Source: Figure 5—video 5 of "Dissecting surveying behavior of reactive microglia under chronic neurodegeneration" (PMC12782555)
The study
The authors film acute brain slices from prion-infected mice to learn how microglia move and interact with neurons during chronic neurodegeneration, and compare disease stages with non-infected controls.

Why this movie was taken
It is one of the slice recordings used to describe the behaviour of myeloid cells around neurons. The acute cortical slice is from a Cx3cr1/EGFP mouse (EGFP replaces part of Cx3cr1) infected with the SSLOW prion strain, at the advanced disease stage (162–169 days after inoculation). Green: EGFP, in myeloid cells including microglia. Blue: Hoechst, a DNA dye used here to locate neuronal nuclei; it is not neuron-specific. Single panel; z-stacks every 5 min over 3 h. Scale bar 20 µm. The dashed oval was added by the authors to mark a place of interest. The file looks like a screen recording: repeated frames are likely, and the player controls and their clock are not experimental time.

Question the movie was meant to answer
How do the EGFP-positive cells, especially near the oval, change position and shape over time relative to neighbouring nuclei?

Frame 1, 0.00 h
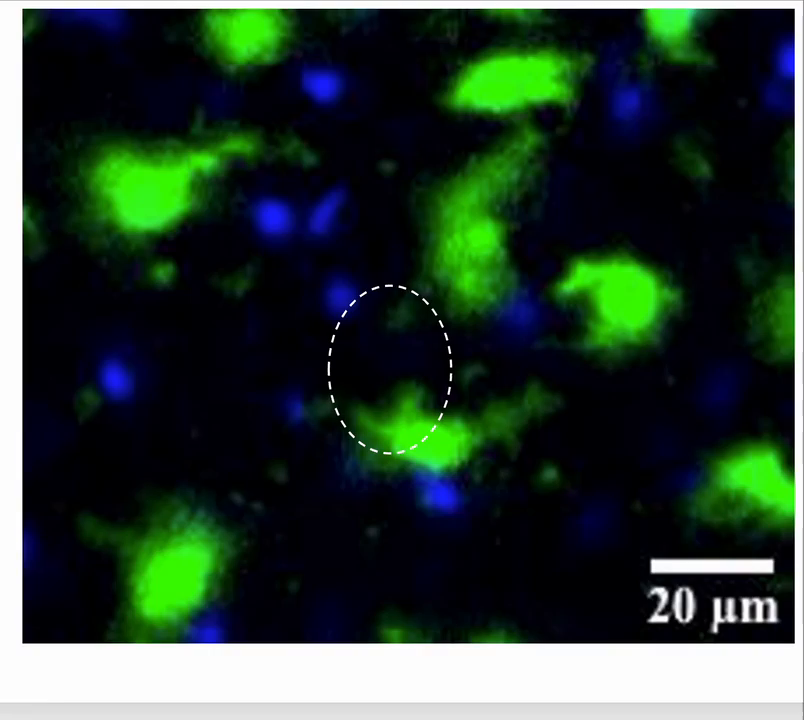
Microglia, the brain's resident macrophages, dominate this infected cortex, and here they look reactive. EGFP driven from the Cx3cr1 locus fills thick somata, many about 15 µm across, with few short, stout processes instead of a fine branched arbor, although thin processes may be too dim to see. EGFP alone cannot separate microglia from other myeloid cells.

In healthy cortex, microglia generally keep their somata in place and survey by extending and retracting fine processes, partly guided by neuronal signals such as fractalkine acting on CX3CR1 and purines acting on P2Y12. Prion infection causes chronic neuronal stress and microglial activation; this recording asks whether such cells still survey with processes or instead move their whole bodies between neurons. Slicing also injures tissue, so it could contribute to their state.

At this moment the cells are spaced apart but not uniform. One, about 30 µm long, is bent and polarized, its wide end beside a Hoechst-stained nucleus near the oval. Another lies along the oval's lower edge, with short protrusions and a nucleus directly beneath it. Most of the oval is free of bright EGFP, so it may mark a site about to be entered or vacated. Hoechst does not identify these neighbours as neurons, and a single frame cannot show whether the polarized shape reflects migration.

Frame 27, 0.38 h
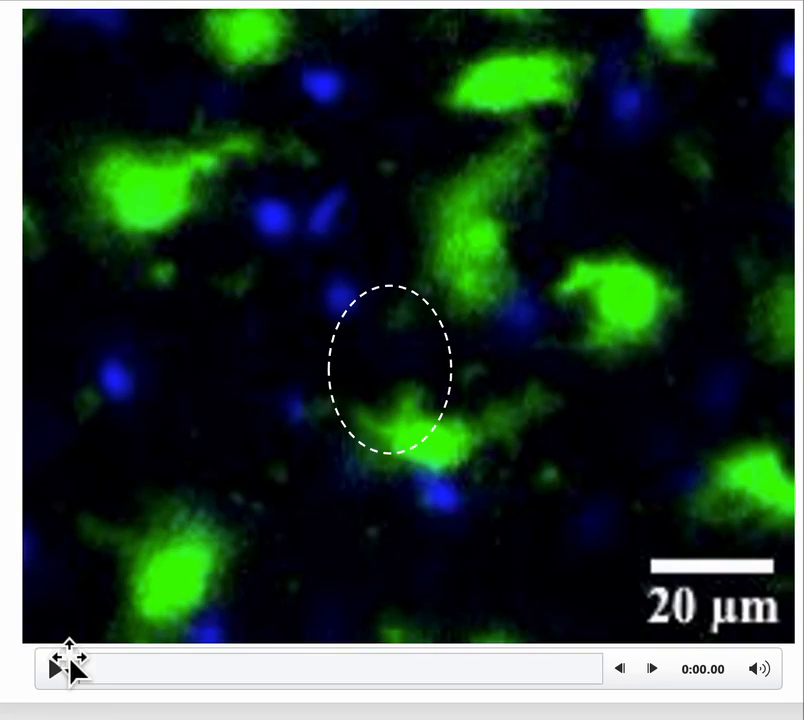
The system has not been observed to advance: every microglial outline, faint EGFP-positive fragment and Hoechst-stained nucleus is unchanged, including the bent cell above the oval and the cell along its lower edge. The recording's player is still at its starting position, so this is almost certainly the first time point held on screen, and the labelled 0.38 h should not be read as elapsed time in the slice.

The stillness therefore says nothing about whether these microglia are stationary. In living brain tissue, microglial processes typically remodel within minutes, so over a real 20-minute interval I would expect at least some change in the protrusions, even if the cell bodies stayed put. The arrangement here remains the baseline: the oval is mostly free of bright EGFP, with one cell at its lower edge and the polarized cell just outside.

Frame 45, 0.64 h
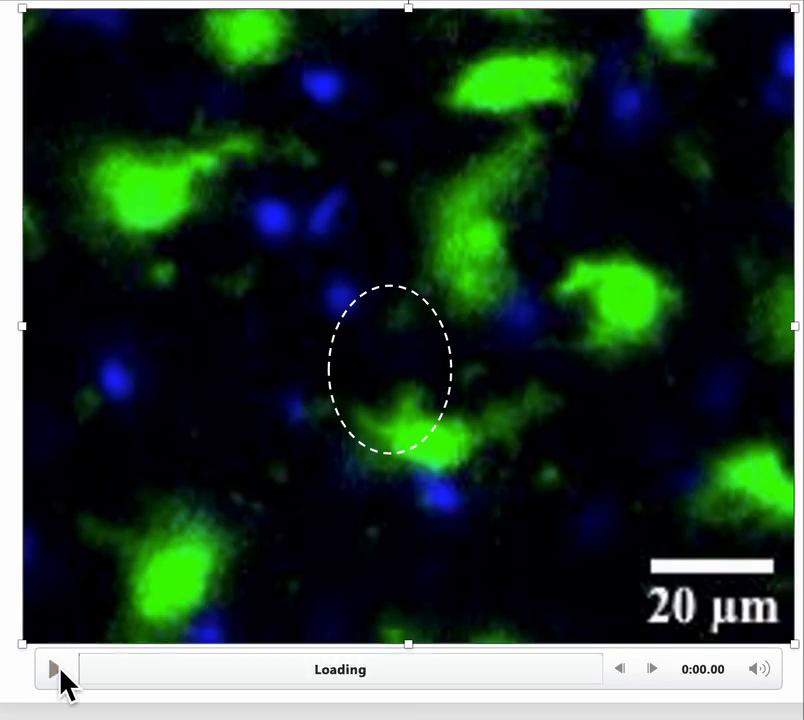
[0.64 h] The microglia are still at their first time point: no cell body, protrusion or Hoechst-stained nucleus has shifted, and the player is only now loading the recording. No slice time has passed, so the labelled 0.64 h tells us nothing about how motile these cells are, and the starting arrangement around the oval stands as the reference for what follows.

Two outcomes can be told apart from here. If these reactive cells survey mainly with processes, the cell at the oval's lower edge should reshape its short protrusions while its soma stays beside the nucleus beneath it. If they survey by moving their bodies, that soma, or the bent cell's, should shift relative to the nuclei, which serve as landmarks as long as they do not drift together with the slice.

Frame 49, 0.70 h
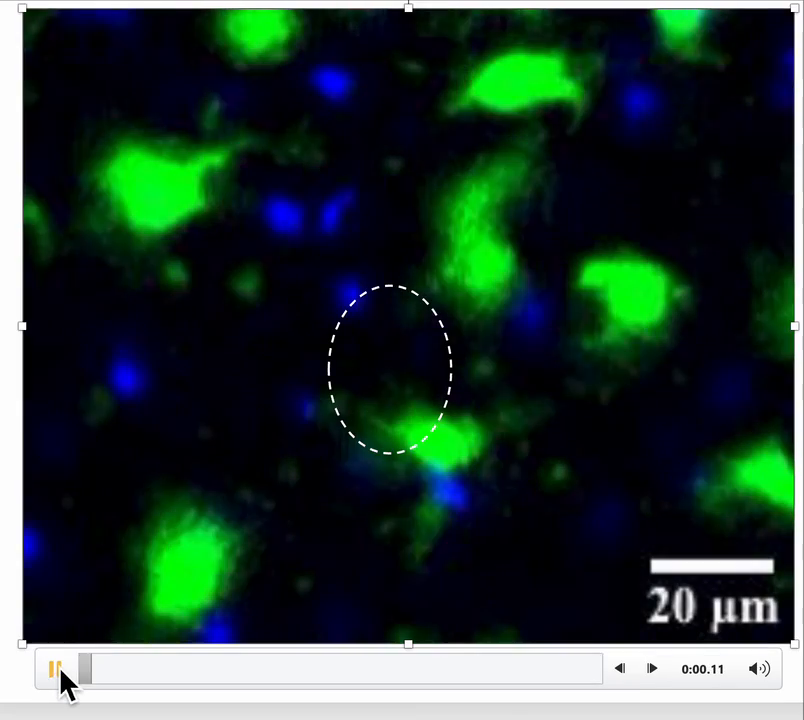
The microglia have now begun to remodel, probably over one or a few 5-minute steps, and so far they mainly change shape. The Hoechst-stained nuclei all shift together by about 1.5 µm, which is slice or stage drift, so I judge movement against them.

The cell at the oval's lower edge pulls back its protrusions on the oval side and its opposite arm fades, while its soma stays against the same nucleus. A faint EGFP-positive extension appears beyond that nucleus. It probably belongs to this cell, reaching around its neighbour, but could be another cell's process or have come from a different depth.

The bent cell shortens its tail and its brightest region shifts about 4 µm toward its wide end, with little advance of that edge. Cytoplasm flowing forward, perhaps by actomyosin contraction at the rear, could do this before true migration. Elsewhere, one cell shortens an arm and another grows a hooked tip, so remodelling is not confined to the oval.

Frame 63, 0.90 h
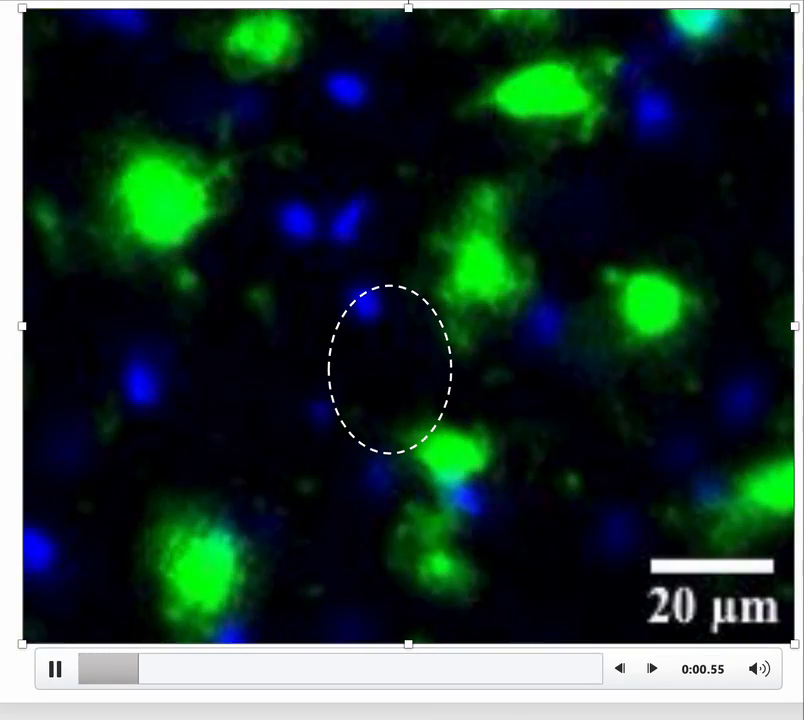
Several microglia are drawing in their arms and rounding up, in about 20 minutes if each player step is one stack. Actomyosin contraction and loss of adhesion could do this, though why several cells do it together is unclear. The bent cell gathers its cytoplasm into a compact soma with a frill of short protrusions, mostly early on, and its tail shortens. Against the nuclei, which drift together by about 2.5 µm, its bright centre moves only about 3 µm, toward the oval side, so contraction explains this better than sustained migration. Its neighbour absorbs its hook, and another cell thins its arm.

The lower-edge cell withdraws from the oval but stays against its nucleus. Beyond that nucleus, the faint extension grows into a lobed mass with a bright core. This cell is probably moving cytoplasm around its neighbour, but because a few nuclei also brighten, a second cell entering the imaged depth remains possible.

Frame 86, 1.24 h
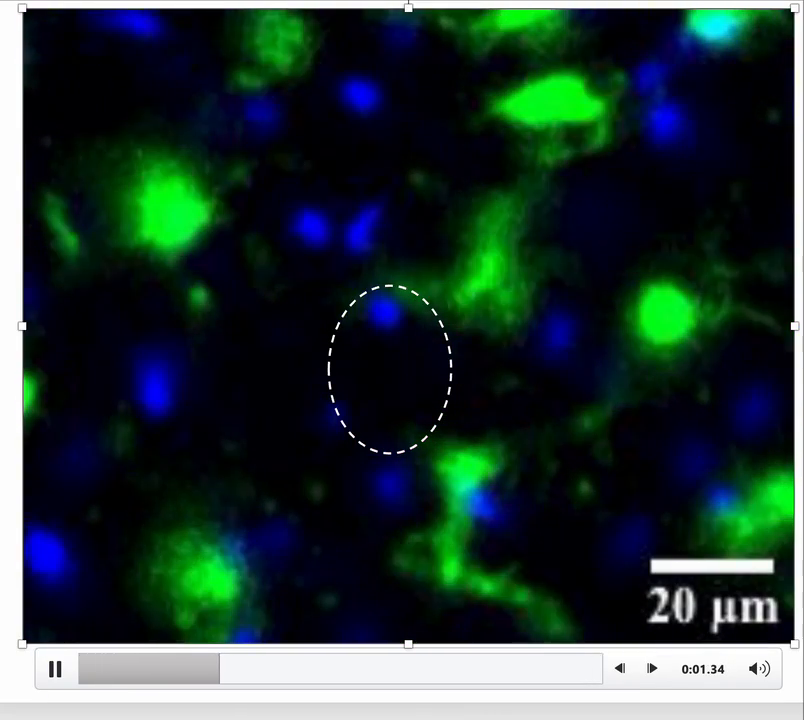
The lower-edge microglion now reaches out with a long process while its soma stays nearly in place. Over about 30–35 minutes of player-derived slice time, its cell body moves only about 2 µm beyond the nuclei's shared drift of about 3 µm. The lobed mass beyond the nucleus narrows into a neck joined to the soma, favouring my one-cell reading, though overlap in depth could still mimic a join. From its far end an arm then extends about 20 µm away from the oval, mostly within 10–15 minutes, and persists. Actin assembly probably drives it. The soma loses about a third of its EGFP signal meanwhile, so its cytoplasm is probably feeding the arm.

The bent cell's compaction was temporary: it spreads again, loses its bright core and sends a faint veil toward the nucleus at the oval's upper edge. Changing depth may contribute, since other cells dim too and new nuclei appear.

The round cell nearby grows thin branches without relocating, so a rounded soma does not mean surveying has stopped. The oval's interior remains largely unoccupied.

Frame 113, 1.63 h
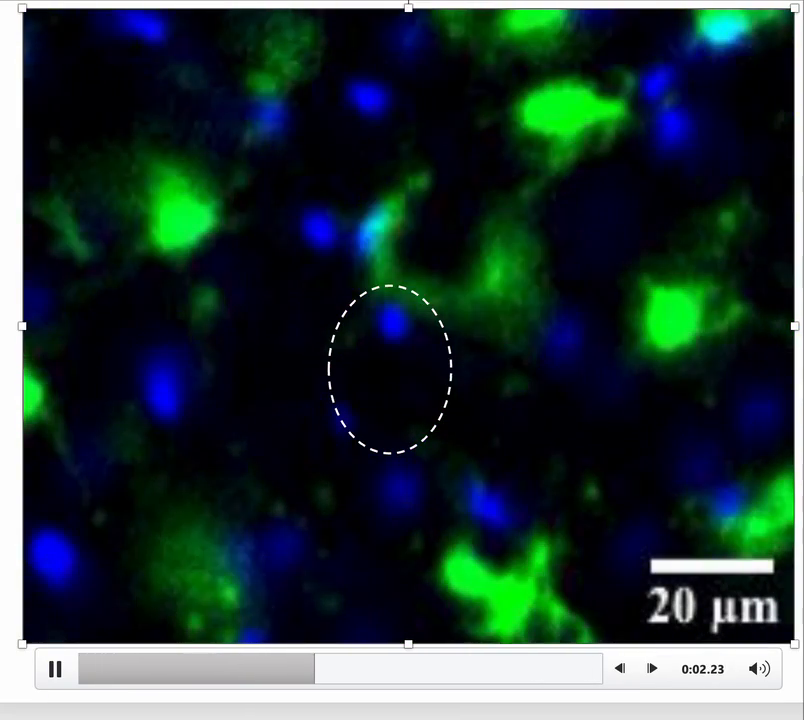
The lower-edge microglion now moves its whole body along the arm it sent out, which makes that arm a leading process. Over roughly 40 minutes of player-derived slice time, a second branch on the opposite side appears and is withdrawn within about 15 minutes, the main arm forks and thickens, and the neck and old soma beside the oval then drain, mostly in the second half. The bulk of the cell ends about 20 µm farther from the oval, whereas the nuclei drift only 1–2 µm. The nucleus it abutted stays behind, so it belonged to a neighbour that the microglion has moved past. Front adhesion with actomyosin contraction at the rear probably drives this; the microglion's own nucleus cannot be followed.

The bent cell meanwhile probes in several directions. A thin arc from its veil crosses the nucleus at the oval's upper edge and runs down that side of the oval for about 15 minutes; it then withdraws, as does a foot sent down the near side. The branch that lasts is the one lining the nearer of the two paired nuclei, which brightens sharply in the final step. This looks like short test contacts followed by commitment to one target, although part of the signal could come from a cell entering the imaged depth.

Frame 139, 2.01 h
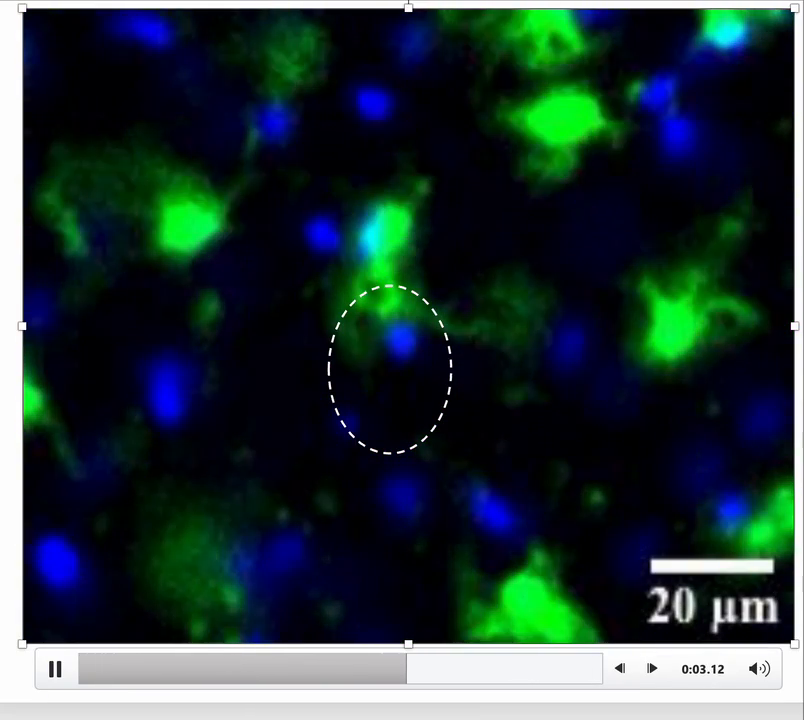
The bent cell now relocates its body too, strengthening the earlier reading that its veil was a leading process. Over about 20 minutes of player-derived slice time, its cytoplasm streams as a curved band, pools at the oval's upper edge, then gathers into a compact bright body against the paired nucleus, nearly 20 µm from its old position; nuclei drift about 1 µm. That nucleus kept its place before and after arrival, so it probably belongs to a neighbour. Rear actomyosin contraction could drive this fast transfer after slow reaching. A faint EGFP haze remains behind, perhaps residual processes or a deeper cell.

For the next 20 minutes the body stays put while its processes spread into the oval and reach the nucleus there. That nucleus shifts slightly more than its neighbours, possibly pushed. The lower-edge cell absorbs its fork and moves several micrometres farther away.

Other microglia remodel branches with somata in place, so body relocation and process surveying coexist here.

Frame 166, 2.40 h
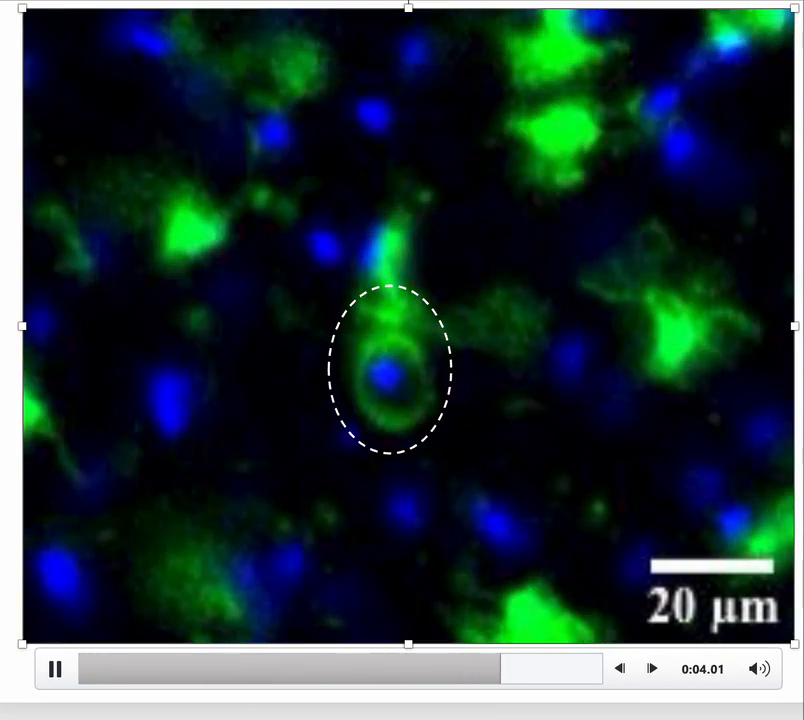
The microglion above the oval now wraps the cell body whose nucleus lies inside it, turning surveying into close envelopment. Over about 40 minutes of player-derived slice time, it extends a thin arc down one side; a second arm appears opposite only after about 30 minutes, and within one more step the two meet as a ring about 12 × 15 µm across, which keeps brightening. Its body stays against the paired nucleus but narrows, so it probably feeds cytoplasm into this cup, built by actin-driven membrane extension.

The enclosed nucleus carried no EGFP before the microglion arrived, and a nearly EGFP-free gap separates it from most of the new wall, so it belongs to a neighbour, possibly a neuron. Beyond the shared drift of about 1.5 µm, it first edges 1–2 µm away from the first arc. Once the second arm forms it swings back and shifts about 4 µm into the ring, mostly in the last 10 minutes. Pressure from whichever arm is advancing could do this, but so could a nucleus moving within its own cell. Closure in depth, engulfment and death are not shown.

Elsewhere, another microglion replaces its hooked branch with a broad fan while its soma stays put.

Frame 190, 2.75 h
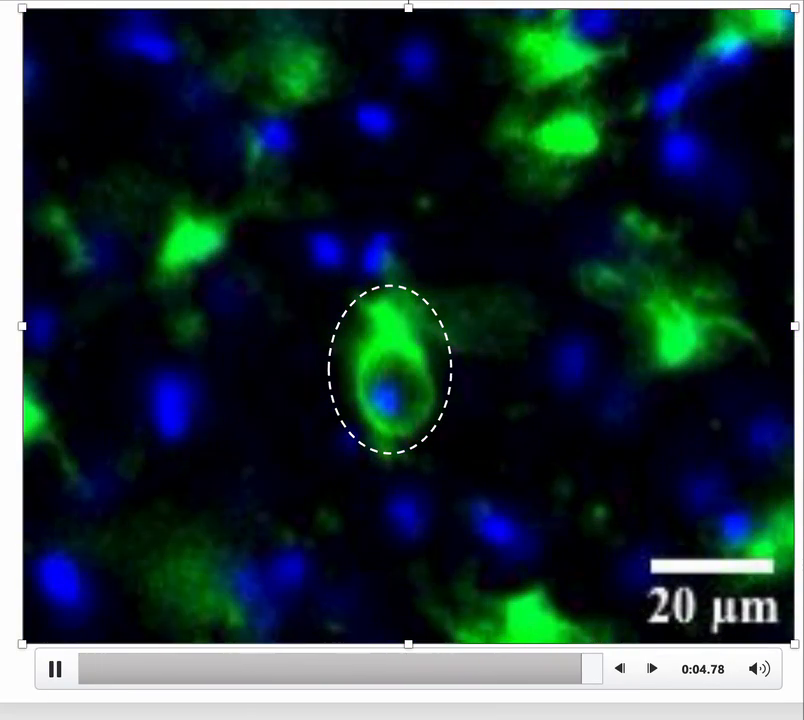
The microglion moves nearly all of its bright cytoplasm onto the enclosed neighbour. Over about 35 minutes of player-derived slice time, it drains the body it kept beside the paired nucleus and packs that cytoplasm onto the top of the cup, 10–15 µm away, while the cup's EGFP signal roughly doubles. Most leaves in the first 10 minutes and the remaining strand then thins to a faint trace, so process wrapping has led to body relocation, perhaps driven by adhesion at the cup and actomyosin contraction at the rear. The paired nucleus stays behind, supporting its assignment to another cell.

The enclosed nucleus moves about 3 µm farther from the incoming body than the shared 1 µm drift, mostly in the first 5 minutes. It now lies off-centre against the lower wall, probably pushed or squeezed. Dim EGFP gradually covers the gap and the nucleus, so the cup may be spreading above or below its neighbour, although glare from the brighter walls could add to this. A short protrusion a few micrometres long also grows from the cup's far wall. The nucleus remains visible and the ring does not shrink, so the neighbour is held in close contact, not visibly digested.

The microglion with the fan divides it into lobes while its soma stays put, so process surveying continues alongside this migration.

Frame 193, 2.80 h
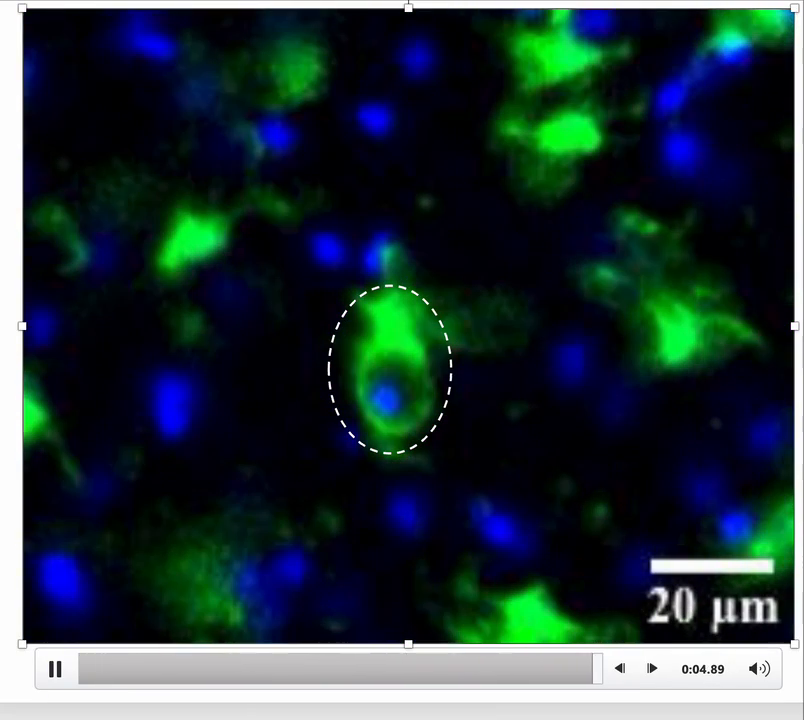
The microglion lets a small share of its cytoplasm slip back from the cup toward its former site, while still holding the enclosed neighbour. In a single player step, probably 5 minutes, the cup loses about a tenth of its EGFP signal, mostly from its side walls, whereas the far wall stays as bright. The body above gains about as much in proportion, and the faint strand beside the paired nucleus becomes roughly twice as bright. Losses and gains of similar size fit cytoplasm moving within one cell. Surrounding nuclei keep nearly the same position, so whole-slice movement is an unlikely cause, although the cup could tilt out of the imaged depth.

The cell therefore keeps a usable link to its former site, but the walls have brightened and dimmed this much before without letting go, so this is more likely a fluctuation than the start of release. The enclosed nucleus barely moves and remains distinct, with no visible digestion.

Elsewhere, the fan-bearing microglion and its neighbours alter their branches a little with stationary somata, so local surveying continues.

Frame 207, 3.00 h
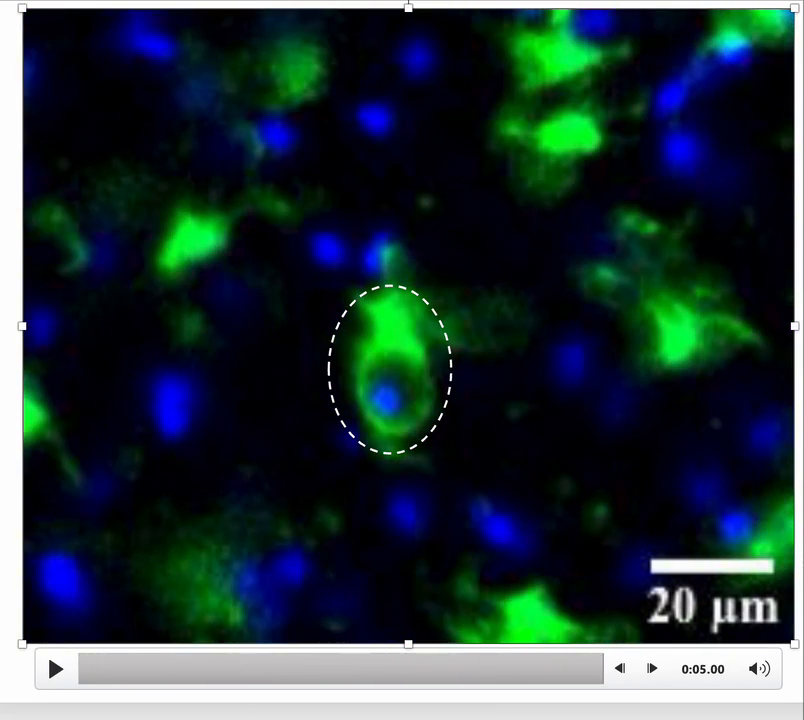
The microglia show no further change: the cup, the enclosed nucleus, the strand toward the paired nucleus and every process elsewhere match the previous time point. The recording has reached its end and holds its last image, so this stillness does not mean that the microglia have settled.

The final state is therefore one microglion still holding a neighbour in its cup, with its brightest cytoplasm just above it and a thin link to its former site. The enclosed nucleus remains distinct, so the movie ends in close envelopment, without visible digestion. In fixed prion-infected brains, most enveloped neurons are only partly encircled, lack apoptotic markers and are rarely engulfed (PMC11601909), so holding without digestion would fit, if this neighbour is a neuron.

Overall, these reactive cells both reshape processes around fixed somata and move their bodies between neighbours. In the study's non-infected slice, microglia keep branched arbors and most somata stay within about 5 µm over three hours, so slicing alone is unlikely to explain the relocation; one recording of each kind cannot settle it. A neuronal marker would be needed to identify the enclosed cell.

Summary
EGFP-positive cells, probably reactive microglia, survey this prion-infected cortex by reshaping processes around fixed somata and by moving their bodies between neighbours. Label times are not slice time: they include a held opening and end, and motion runs only from 0.70 to 2.80 h. That stretch holds 44 steps, or about 3.7 h at 5 min each, so intervals are approximate.

By 0.90 h several cells draw in their arms. Around 1.24 h the cell at the oval's lower edge extends an arm, and by 1.63 h its bulk lies about 20 µm farther from the oval, past a nucleus that stays behind. The bent cell briefly probes the oval's nucleus, withdraws, then moves its cytoplasm to a paired nucleus by 2.01 h. By 2.40 h its processes enclose the oval's nucleus in a ring about 12 × 15 µm across, and by 2.75 h most of its bright cytoplasm sits on this cup. At 3.00 h it still holds the neighbour, without visible digestion. Reaching first and moving the body afterwards suggests actin-driven protrusion followed by actomyosin contraction, though neither was imaged.

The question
The movie answers this partly. At 0.00 h the oval's interior is nearly empty of bright EGFP, with one cell at its lower edge. That cell leaves by 1.63 h, while the bent cell reaches the paired nuclei. This second cell enters the oval from above, rings a nucleus at 2.40 h and concentrates its cytoplasm above it by 3.00 h. Nuclei outside the oval mostly drift together, so these movements are not slice drift. In the study's non-infected slice most somata stay within about 5 µm over three hours, so relocation is unlikely to come from slicing alone.

Single-cell identity across depth, closure of the cup, and the enclosed cell's type and fate are not resolved.

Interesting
1. The enclosed nucleus moves about 10 µm relative to its neighbours between 1.63 and 3.00 h, fastest as the ring closes. It had crept about 2 µm before that, so contact with the microglion may not be the only cause. The microglion may push or drag the cell, or the nucleus may move inside it. I am fairly sure of the displacement, less of its cause. Label the neighbour's membrane and inhibit myosin II or Arp2/3.

2. That nucleus is about 5 µm wide, the smallest of a dozen measured, although most others here are only 5–6 µm, so its size alone does not show condensation. The ring first closes around empty-looking space with the nucleus at its rim, so this could be one neuronal soma with an off-centre nucleus, or a small cell caught beside a soma whose nucleus is out of view; confidence is low. Combine a live neuronal reporter with a viability dye, phosphatidylserine and lysosomal probes, and film longer to see release or digestion.

3. Cytoplasm moves in bursts after slow, partly withdrawn probing, and about a tenth of the cup's signal slips back at 2.80 h. Contact with a suitable target may trigger body transfer. I am moderately sure of the bursts; the reversal is small and within earlier wall fluctuations. Track the microglial nucleus and actin in faster three-dimensional stacks, and block P2Y6, which microglia need to phagocytose neurons in other models (PMC8733854); P2Y12 is a weaker choice because reactive microglia in prion disease strongly reduce it (PMC13365027).

